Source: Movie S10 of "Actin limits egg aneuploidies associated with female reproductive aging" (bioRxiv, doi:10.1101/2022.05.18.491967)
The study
The authors use drugs that disrupt or stabilise F-actin or microtubules in mouse eggs, and deplete the cohesin subunit Rec8, part of the complex that links sister chromatids. They test what the cytoskeleton does to chromatids when this linkage is weakened.

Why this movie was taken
It is the DMSO (solvent) control for eggs treated with SiR-Actin, an F-actin stabiliser. A metaphase II-arrested egg from a young mouse, expressing TRIM21, was injected with concentrated Rec8 antiserum so that Rec8 is fully degraded (TRIM-Away). Magenta is H2B-mRFP, labelling chromosomes; spindle, actin and cell outline are not shown. Single panel. Live confocal imaging, with stacks of about 40 µm at 1.5 µm steps; how the stacks were displayed for the movie is not stated. One frame every 5 min, printed clock 0 to 180 min. Scale bar 10 µm. The magenta signal at the lower left edge is not identified in the paper.

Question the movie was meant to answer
What happens to the arrangement and position of the chromosomes over three hours in a control egg without Rec8?

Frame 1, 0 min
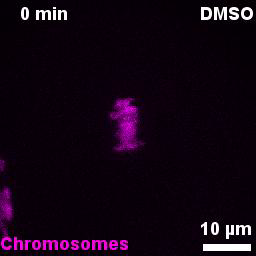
A mouse egg at metaphase II waits for sperm with its 20 chromosomes lined up on a barrel-shaped spindle. Each is a pair of sister chromatids, held together at this stage by Rec8 cohesin around the centromere. Microtubules pull the sister kinetochores toward opposite poles, and cohesin resists, so tension balances each pair at the equator. Normally cytostatic factor keeps the APC/C inactive, separase stays inhibited and Rec8 remains intact until fertilisation. Here TRIM21 and the injected antiserum send Rec8 to the proteasome, removing that link without the cell-cycle signal for anaphase. The separated chromatids would then be moved by spindle microtubules, and perhaps by actin, while the egg remains arrested. This DMSO egg shows what happens with actin dynamics left unaltered.

At the start the chromosomes still form a plate, with H2B-mRFP packed into a band about 11 µm long and 4–6 µm across, presumably seen edge-on with the unlabelled spindle running across it. Its edges are ragged: chromatin juts out to one side near one end and to both sides at the other. These may be chromosome arms or chromatids already slipping from the equator; H2B alone cannot show whether sisters have parted. No two separated sets are visible, so nothing resembles anaphase.

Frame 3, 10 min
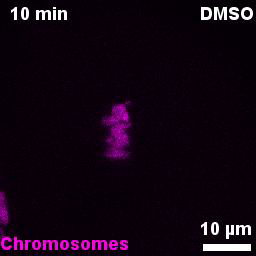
The chromosomes keep their plate and show no anaphase-like split. H2B-mRFP remains one band about 11 µm long, so most chromatids are still near the equator. The main change is in its outline: near one end, a tuft projecting toward one pole pulls in by 5 min, then chromatin sticks out on that side again by 10 min, reaching about 2 µm beyond the band. This may be one or a few chromatids shuttling on spindle microtubules, or arms moving into view.

If Rec8 is already gone, each lone chromatid lacks a sister to resist poleward pull. It could stay near the middle through attachments to both poles, or because microtubules push its arms outward from the poles; both are guesses. Incomplete loss of linkage at this point would look similar.

The plate also shifts about 2 µm between 5 and 10 min, but the unidentified neighbouring signal moves the same way, so much of this is probably whole-egg or stage drift rather than spindle migration.

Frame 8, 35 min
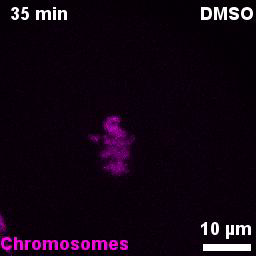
Individual chromatids now appear to be leaving the plate, which is early evidence that sister linkage is failing without a coordinated anaphase. The tuft near one end lengthens by 15 min, and by 20 min a small H2B-positive body has come free of it. This favours a shuttling chromatid over a loose arm, though a whole chromosome cannot be excluded. At the same level, chromatin reaches out on the opposite side. Both extend furthest at 25 min, about 5–6 µm from the plate's midline, so these could be two parted sisters pulled toward opposite poles, but H2B cannot pair them.

Neither keeps going: by 30–35 min the free body has come back to about 4.5 µm and the opposite projection has shortened. Out-and-back movement suggests changing kinetochore attachments or opposing pushing forces on the arms, with actin's share unknown. Most chromatids stay near the equator, but the band is looser and about 6 µm wide, with one end curled. The plate again drifts along with the neighbouring signal.

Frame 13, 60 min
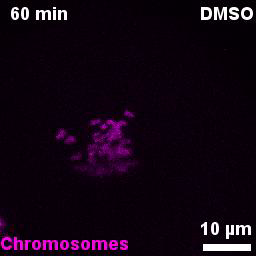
The plate is now coming apart into scattered, still condensed bodies, as expected if most sister pairs have lost Rec8 linkage while the egg stays arrested. The opposite projections lengthen again by 45 min, then loosening spreads through the band. By 60 min the main chromatin mass is about 9 µm wide, and outlying bodies stretch the whole set to about 17 µm.

Release remains piecemeal: no two matching sets form, which argues against separase-driven anaphase. The leading bodies on one side go from about 6 to 10 µm from the middle between 45 and 60 min, roughly 0.3 µm/min, and resolve into two. Across the plate, a body stands free at 50 min but is no longer distinct by 55 min, so it may have returned or been hidden. Another separates from one end.

Single chromatids attached to one pole would probably scatter like this. The outliers favour one side, perhaps through unequal attachments or spindle tilt. The neighbouring signal barely moves, so drift does not explain the spread; actin's contribution remains unresolved.

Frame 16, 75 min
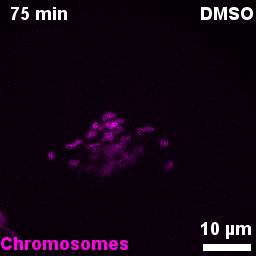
The chromatids now scatter toward both presumed poles, as expected when individual kinetochores respond to microtubules without a sister to balance them. The outliers span about 25 µm by 75 min, up from 17 µm, which approaches typical mouse MII spindle length, so the farthest may be near the poles. Bodies emerge on the formerly sparse side by 65 min, and its leading edge advances from about 7 to 12 µm from the middle by 75 min, roughly 0.4–0.5 µm/min. The one-sided bias noted earlier was therefore temporary.

Movement is not all outward. The paired leaders on the other side are no longer distinct at 70 min, when another body leads, and the one that left the plate's end appears to rejoin it. Attachment turnover could explain this, though spindle rotation and tracking errors cannot be excluded.

The central mass is also resolving into separate rods, some aligned with the spread, as telocentric mouse chromatids pulled poleward might be. Many remain central, so this is still unsynchronised scattering; actin's share stays unknown.

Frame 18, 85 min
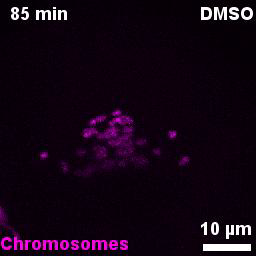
The farthest chromatids now seem to be nearing the limit of their outward travel, while others still move back and forth. The outlier span grows from about 25 to 28–29 µm by 80 min, then hardly changes by 85 min. One leader gains about 1.5 µm and the opposite one about 2.5 µm before both slow almost to a stop. Stalling on both sides would fit arrival near the spindle poles, where pulling kinetochore fibres become short, though the unlabelled poles could lie elsewhere.

Behind them, direction varies from one body to another. A rod on one side apparently returns about 3 µm toward the main mass by 80 min, while a neighbour moves about 1.5 µm outward. This supports independent, changeable attachments, or opposing pushes on chromatid arms. The central chromatin also draws closer together at 80 min and loosens again by 85 min, perhaps partly through overlap or tilt. Many chromatids remain central, so scattering is still incomplete; actin's share stays unresolved.

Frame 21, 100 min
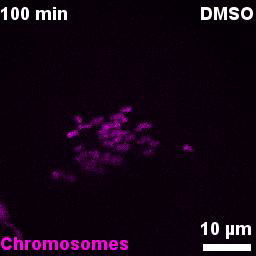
The egg now scatters more of its central chromatids, while the farthest ones stop gaining ground. The main population widens from about 13–14 to 19 µm by 100 min as separate rods move out on both sides of a still-crowded middle. Rods become especially clear at 90 min, mostly aligned with the spread, as expected if microtubules pull on the kinetochores near one end of each telocentric chromatid.

The outlier span peaks at about 31 µm at 90 min, then falls to about 28 µm. Of two leaders on one side, only one remains distinct at 90 min; across the plate, the farthest body is no longer seen at its former site by 95 min. They may have moved back inward or out of the imaged volume. Rejoining would fit unstable attachments, so arrival near a pole need not be permanent.

By 100 min the line joining the outliers tilts by roughly 10°, but the central rods show no clear matching turn. A change in which chromatids lead explains that better than rotation of the whole spindle or egg. No two compact sets form; actin's contribution remains unresolved.

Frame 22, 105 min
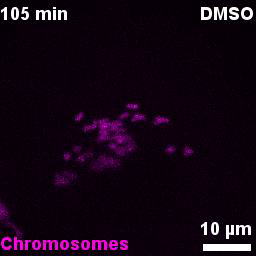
The egg keeps redistributing its chromatids inside a span that is no longer growing: the outermost bodies remain about 27–28 µm apart while those behind them rearrange. On one side, a rod and a smaller body each sit about 3.5 µm farther out than their likeliest counterparts at 100 min, about 0.7 µm/min if those matches are right. The smaller one now lies some 3–4 µm behind the leader, which has barely moved, supporting an outer limit such as a spindle pole.

Other nearby bodies are no longer distinct between these outliers and the crowded middle. On the opposite side, a bright rod also disappears from its site while another stays put but turns. Return to the centre would fit unstable attachments, but movement in depth or overlap could also explain these losses. Rod orientations now differ, which a simple whole-spindle rotation would not produce. The neighbouring signal hardly moves, so drift is not responsible. Scattering remains unsynchronised, with actin's contribution unresolved.

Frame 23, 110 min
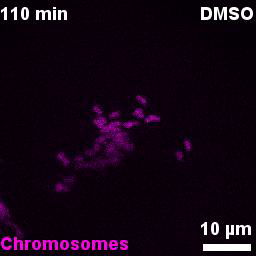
The egg keeps its chromatids in motion without spreading them further: the outermost bodies stay about 27–28 µm apart while those inside travel in both directions. On one side, the rod lying off the upper shoulder of the crowded middle is gone from its site, and its likeliest counterpart sits about 2 µm closer in, roughly 0.4 µm/min if the match is right. Across the spindle, a bright rod apparently retreats farther, by about 4 µm (0.8 µm/min). Yet the smaller body behind the leader moves out another 2 µm and now lies beside it, while the leader itself mainly turns. That again supports an outer limit, perhaps a pole.

Several rods now lie obliquely or across the spread, as would be expected if individual kinetochores are releasing and reattaching, though forces on the arms could turn them too. The neighbouring signal barely shifts, so drift cannot explain these opposing moves. Many chromatids remain central, and actin's share is still unresolved.

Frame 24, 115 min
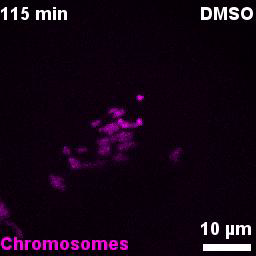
The egg's chromatids now draw inward on one flank, and the set shortens again: the outlier span falls from about 28 to 25 µm. On the side that held two neighbouring leaders, only one broader body remains, 2 µm or so closer in than the farther of them. The two may overlap there, or one may have left the imaged volume. Nearer the middle on that side, the outermost bright rod is gone and its likeliest counterpart lies about 3 µm inward, around 0.6 µm/min. The body at the upper edge of the set keeps its place but looks shorter; compression cuts off one end, so a turn cannot be inferred.

The crowded middle opens into separate rods, many again aligned with the spread, as if oblique chromatids had regained microtubule attachments or been swung round by forces on their arms. On the other flank, the broad leader holds its distance while a body behind it falls back by about 2 µm. Losing ground at only one end suggests that poleward positions are given up chromatid by chromatid, though spindle tilt could shorten the span too. The neighbouring signal barely moves, and actin's share remains unresolved.

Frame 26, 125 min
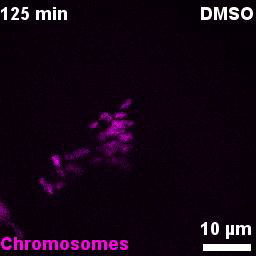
The egg's chromatids have become lopsided: those on one flank have gone, while those on the other collect away from the middle. The lone far body is replaced at 120 min by a fainter one about 7 µm closer in, and by 125 min none stands apart on that side. As one chromatid's return this needs about 1.4 µm/min, faster than earlier moves, so departure from the imaged volume is a serious alternative.

On the opposite flank, chromatids do not join this retreat. A bright body advances about 3 µm by 120 min, then nearly stalls, while the broad leader edges outward and resolves into two bodies, probably near a pole. With that flank lying low and the middle higher, the set now runs obliquely, about 35° from its direction at 90 min. The central rods have not turned with it, so lopsided chromatid positions, rather than rotation of the whole spindle, probably cause the tilt.

Between 120 and 125 min, the central chromatids draw into a band about 7–8 µm wide, and the upper-edge spot moves about 3 µm inward as a rod. Regained two-pole attachment or polar pushing on arms could gather them. The two groups are unequal, so this still is not anaphase; actin's share remains unresolved.

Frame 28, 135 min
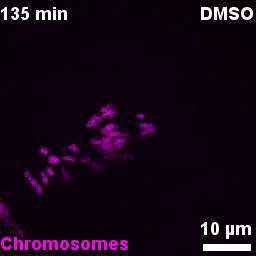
The egg is again sending chromatids toward both presumed poles, so the earlier lopsidedness was partly temporary. On the flank that had emptied, a spot and a rod stand clear of the central mass by 130 min, and the leading edge on that side advances about 4–5 µm in 5 min, roughly 0.9 µm/min. It then stalls at 135 min as the rod becomes a broader body, perhaps joined by another chromatid. Poleward capture would fit this quick move and stop, though re-entry from outside the imaged volume is possible.

On the fuller flank, bodies line up across the spread by 130 min, then separate into at least eight pieces. Their leader moves out nearly 3 µm over 10 min, and the overall span recovers from about 24 to 27 µm. The upper-edge rod keeps moving inward, about 4 µm.

The side-by-side arrangement suggests a shared distance limit near a pole, but most chromatin is still central and the flanks are unequal, unlike anaphase. The neighbouring signal barely moves; actin's share remains unresolved.

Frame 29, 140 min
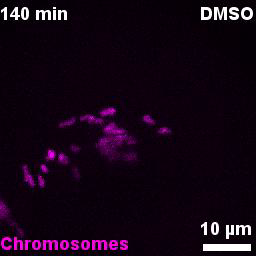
The egg is pulling its chromatids apart again on both flanks. The outlier span grows from about 27 to 30 µm, close to the 90 min peak of about 31 µm, so the roughly 28 µm limit inferred since then was not a fixed boundary. On the sparse flank, a narrow rod now leads about 3.5 µm beyond the former broad body, about 0.7 µm/min, and the spot beside it moves out by nearly 2 µm. If that body held two chromatids, the second may have returned or left the imaged volume.

At the upper edge, two thick bodies resolve into at least three rods lying roughly along the spread. The foremost reaches about 5.5 µm toward the fuller flank, as poleward capture of one chromatid from an overlapping group could produce.

Faint chromatin bridging the middle to that flank has gone, leaving a gap, though one faint rod there apparently moves inward by about 2 µm. The neighbouring signal stays put; actin's share remains unresolved.

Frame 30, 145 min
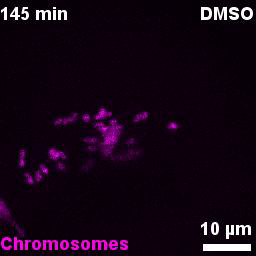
The egg now carries its outermost chromatids farther apart while the middle gathers, so chromatids are still responding separately. The outlier span reaches about 32 µm, the widest yet. The leader on the sparse flank moves out about 2 µm (0.4 µm/min), but the rod behind it swings round and retreats by about 1.7 µm. Such opposite moves by neighbours fit separate, changeable attachments better than spindle stretching alone, though the spindle may also be lengthening.

On the fuller flank, the long leading body is replaced by two rods lying apart, as if it had been two overlapping chromatids. A faint body behind them appears to return about 2.5 µm toward the middle.

The densest central chromatin narrows from about 8 to 4.5 µm, with faint rods on either side. Two-pole attachment or pushing on the arms could hold it near the equator, but overlap in depth may exaggerate the narrowing. The neighbouring signal barely moves; actin's share remains unresolved.

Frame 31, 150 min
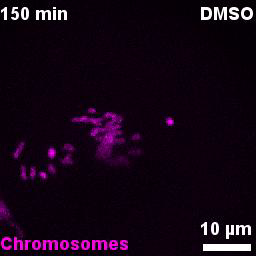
The egg now holds its outermost chromatids at about the same separation, with the outlier span near 32 µm, while those inside are exchanged in both directions. The foremost upper-edge rod, which had been heading for the fuller flank, falls back toward the middle by about 3.5 µm (0.7 µm/min). On the sparse flank, the rod behind the leader is gone, either continuing its earlier retreat into the central mass or leaving the imaged volume.

Meanwhile, the faint rods beside the middle disappear and two bodies become distinct behind the fuller-flank cluster. One could be a cluster member slipping back by about 2 µm; the other may be a faint rod that moved about 4–5 µm outward. The space between middle and cluster is now poor in chromatin. Several chromatids in that cluster now lie across the spread; near a broad, acentriolar mouse pole, slackened pulling could let arms swing sideways.

The central chromatin fans into rods along the spread, about 7 µm wide, so its tight gathering was brief. Unstable single-chromatid attachments fit best; actin's share remains unresolved.

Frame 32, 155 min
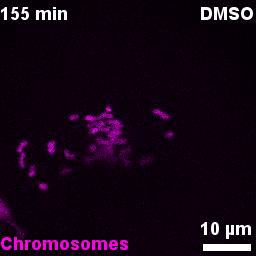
The egg still holds its outermost chromatids about 31 µm apart, so overall spreading has paused while exchange continues inside. On the sparse flank, the lone leader is replaced by a spot and an oblique rod about 4–5 µm apart. The body 7 µm behind it is gone from its site. If that body supplied either one, it moved at about 1.4 µm/min, fast for this egg but possible for poleward capture; entry from outside the imaged volume is the alternative.

On the fuller flank, the foremost chromatids now form an arc across the spread about 10 µm long, two of them almost end to end. One moves about 2.4 µm sideways rather than outward, as might happen around a broad, acentriolar pole. Fewer bodies are distinct behind them, through overlap or return.

Nearer the middle, the long upper-edge body resolves into at least two pieces with little advance, while many central rods remain parallel to the spread, suggesting continued microtubule alignment. The neighbouring signal barely moves; actin's share remains unresolved.

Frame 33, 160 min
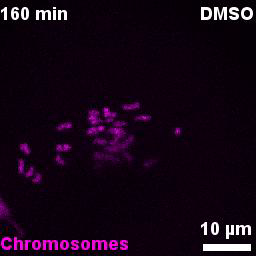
The egg moves its outermost chromatids slightly farther apart, from about 31 to 33 µm, the widest so far, while chromatids behind them change places in both directions. On the sparse flank, the oblique rod has gone and its likeliest counterpart lies nearly 4 µm closer to the middle, aligned with the spread (roughly 0.7 µm/min). Its neighbouring spot instead moves out by about 2 µm. Such opposing moves side by side again fit separate, unstable attachments better than a change in spindle length. A second rod emerges near the upper middle on that side.

On the fuller flank, the four leaders draw together sideways, their arc shortening from about 9.5 to 6.5 µm without advancing, perhaps by converging on a shared pole region; turning of the spindle could contribute. Behind them, a crosswise body appears to swing into line and retreat about 2.5 µm, while the upper rod moves outward by a similar distance.

Central chromatin loosens but remains the largest group. The neighbouring signal barely moves, and actin's share stays unresolved.

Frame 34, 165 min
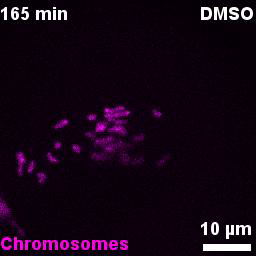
The egg's chromatids keep trading places, and the set shortens: the outlier span falls from about 33 to 31 µm, because the sparse flank's lone far spot is no longer at its site. It may have retreated nearly 6 µm to become the spot above, but a shorter path, about 3 µm outward by a nearby rod now turned end-on, explains that spot better. The far spot could then have left the imaged volume. Nearby, another rod apparently rejoins the upper middle, while a faint one lower down advances nearly 3 µm (about 0.6 µm/min).

On the fuller flank, a two-lobed body is replaced by two spots about 4 µm apart, probably two overlapping chromatids separating as one moves back toward the middle. A neighbour advances about 1.4 µm. Two leaders now lie end to end without advancing, so this flank's outer limit holds.

Upper central chromatids gather into parallel rods, consistent with microtubule alignment. The neighbouring signal barely moves; actin's share remains unresolved.

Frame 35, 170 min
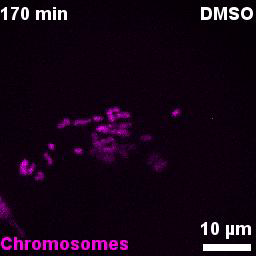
The egg sends chromatids outward again on the sparse flank, and the outlier span recovers from about 31 to 34 µm, marginally the widest so far, so the last shortening did not mark lasting collapse. The upper spot there advances about 4 µm (0.8 µm/min), and a short rod nearer the middle moves out about 1.6 µm. Below them, a faint oblique rod gives way to a broader, diffuse patch with more than twice its H2B signal as faint chromatin beside it disappears, probably a second chromatid arriving, though a single one moving into better focus could also brighten.

On the fuller flank, the two end-to-end leaders shorten from about 5 to 3 µm and draw beside their neighbour without advancing. Convergence on a shared pole region fits, but turning end-on or overlap would look similar. A spot behind them moves outward about 1.4 µm.

A rod now fills the gap along the upper edge, forming a file of three bodies, probably successive chromatids on similar microtubule paths. Many parallel rods remain central. The neighbouring signal barely moves; actin's share remains unresolved.

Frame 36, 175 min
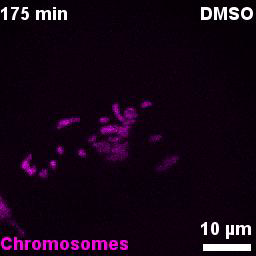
The egg's outermost chromatids lose ground again, and the outlier span falls from about 34 to 30 µm as the sparse flank's far spot leaves its site. A short rod appears off the upper middle. If this is the same chromatid, it returned over 6 µm at about 1.3 µm/min, but release of a nearby central rod while the far spot left the imaged volume is also plausible. Below it, another rod advances about 2 µm. The diffuse patch draws out into one oblique body 5–6 µm long, nearly twice the length of its neighbours and almost as bright overall as before. Two chromatids lying nearly end to end fit this better than one that only turned or refocused.

Much of the middle and fuller flank shifts about 1–2 µm toward the sparse side while the neighbouring signal stays still, perhaps through modest spindle or egg movement. Within that shift, two upper-edge bodies merge or overlap, though compression trims one end of the pair.

At the top of the middle, parallel rods give way to an oblique rod and a rounded body, probably a curled or end-on chromatid, suggesting local loss of alignment. Actin's share remains unresolved.

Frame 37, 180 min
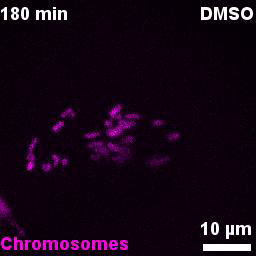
The egg ends the three hours with chromatids still scattered and moving independently, at an almost unchanged outlier span of 29–30 µm. On the sparse flank, the likeliest matches move oppositely: the middle body advances nearly 4 µm (0.7 µm/min) to take the lead, while the lower, former leader retreats about 2 µm.

On the fuller flank, the upper-edge body resolves into two about 3.5 µm apart, so it was probably an overlap rather than a lasting merger. The leaders form a crosswise file about 7 µm long without advancing, again suggesting a broad pole region. A spot between that flank and the middle is gone, perhaps having joined the cluster.

At the top of the middle, an aligned rod replaces the rounded body, so the loss of alignment was brief. Chromatin stays condensed in unequal groups, supporting continued arrest without sister linkage. Judging actin's share needs the SiR-Actin comparison.

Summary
In an arrested metaphase II egg, Rec8 cohesin holds sister chromatids together against opposing microtubule pull. Degrading Rec8 removes this link without the anaphase signal. At 0 min the chromosomes formed a compact plate about 11 µm long. From about 15–25 min, bodies left it on both sides, then partly returned. Loosening spread after 45 min, and the outlier span grew from 17 µm at 60 min to 28–29 µm by 80–85 min. Individual rods, probably single chromatids, then moved outward, inward or turned independently, while a crowded middle persisted.

The set contracted and became lopsided and oblique at 115–125 min, refilled its emptied flank by 130 min, and reached its widest spans, 33–34 µm, at 160 and 170 min. It ended at about 30 µm, with chromatin still condensed in unequal groups. Changing attachments of lone kinetochores to spindle microtubules probably drive this scattering during continued arrest. The spindle was not labelled, and this movie alone cannot separate actin's contribution.

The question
In this control egg, the chromosomes lost their plate and scattered along one main axis, probably the spindle's, without forming two matching sets. The movie answers this clearly for overall arrangement: compare the plate at 0 min with scattering at 85 min, lopsidedness at 125 min, wide separation at 170 min and persistent scatter at 180 min.

It answers position only partly. Many bodies stayed central and others reached outer zones on both sides, but distances from the poles and cortex are unknown. Tracks are uncertain because bodies overlap or may leave the imaged volume. Scatter also varies between eggs: in two other fully Rec8-depleted control eggs from the study, sampled every 30 min, the set reached about 33 and 24 µm edge to edge, against 35 µm here at the same sampling. In the SiR-Actin egg (Movie S11), the chromosomes stayed a plate about 14 µm long throughout. That fits stabilised F-actin restraining the chromatids, but it is one egg per condition here.

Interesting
1. Neighbouring bodies moved in opposite directions, commonly at about 0.4–0.9 µm/min (140–145 and 155–160 min). In mouse eggs carrying a few natural single chromatids, these also either oscillate between the poles or stay in the plate, and they keep Aurora B/C only at the outer kinetochore (PMC11442388). That pool may keep destabilising attachments here. Independent motion is fairly certain; this mechanism is a guess. Track labelled kinetochores and microtubules at shorter intervals, with and without Aurora inhibition.

2. A central group persisted to 180 min and briefly tightened at 125 and 145 min. Single kinetochores may attach to both poles, arms may be pushed outward from the poles, or some linkage may remain. Persistence is clear; its cause is not. Count centromeres, examine cold-stable fibres, and deplete the chromokinesin Kif22.

3. Leaders on one flank lined up crosswise at 155 and 180 min, with little outward advance at either time, suggesting a broad acentriolar pole. The peak span resembles the 33 ± 4 µm measured for mouse prometaphase II spindles (PMC6680117), so it need not mean unusual elongation. Bodies may also pass the poles: in the study's SiR-Tubulin egg, one chromatid lay beyond the labelled spindle at 160–170 min. My confidence is moderate for the pole and low for elongation. Image tubulin and a pole marker alongside H2B.

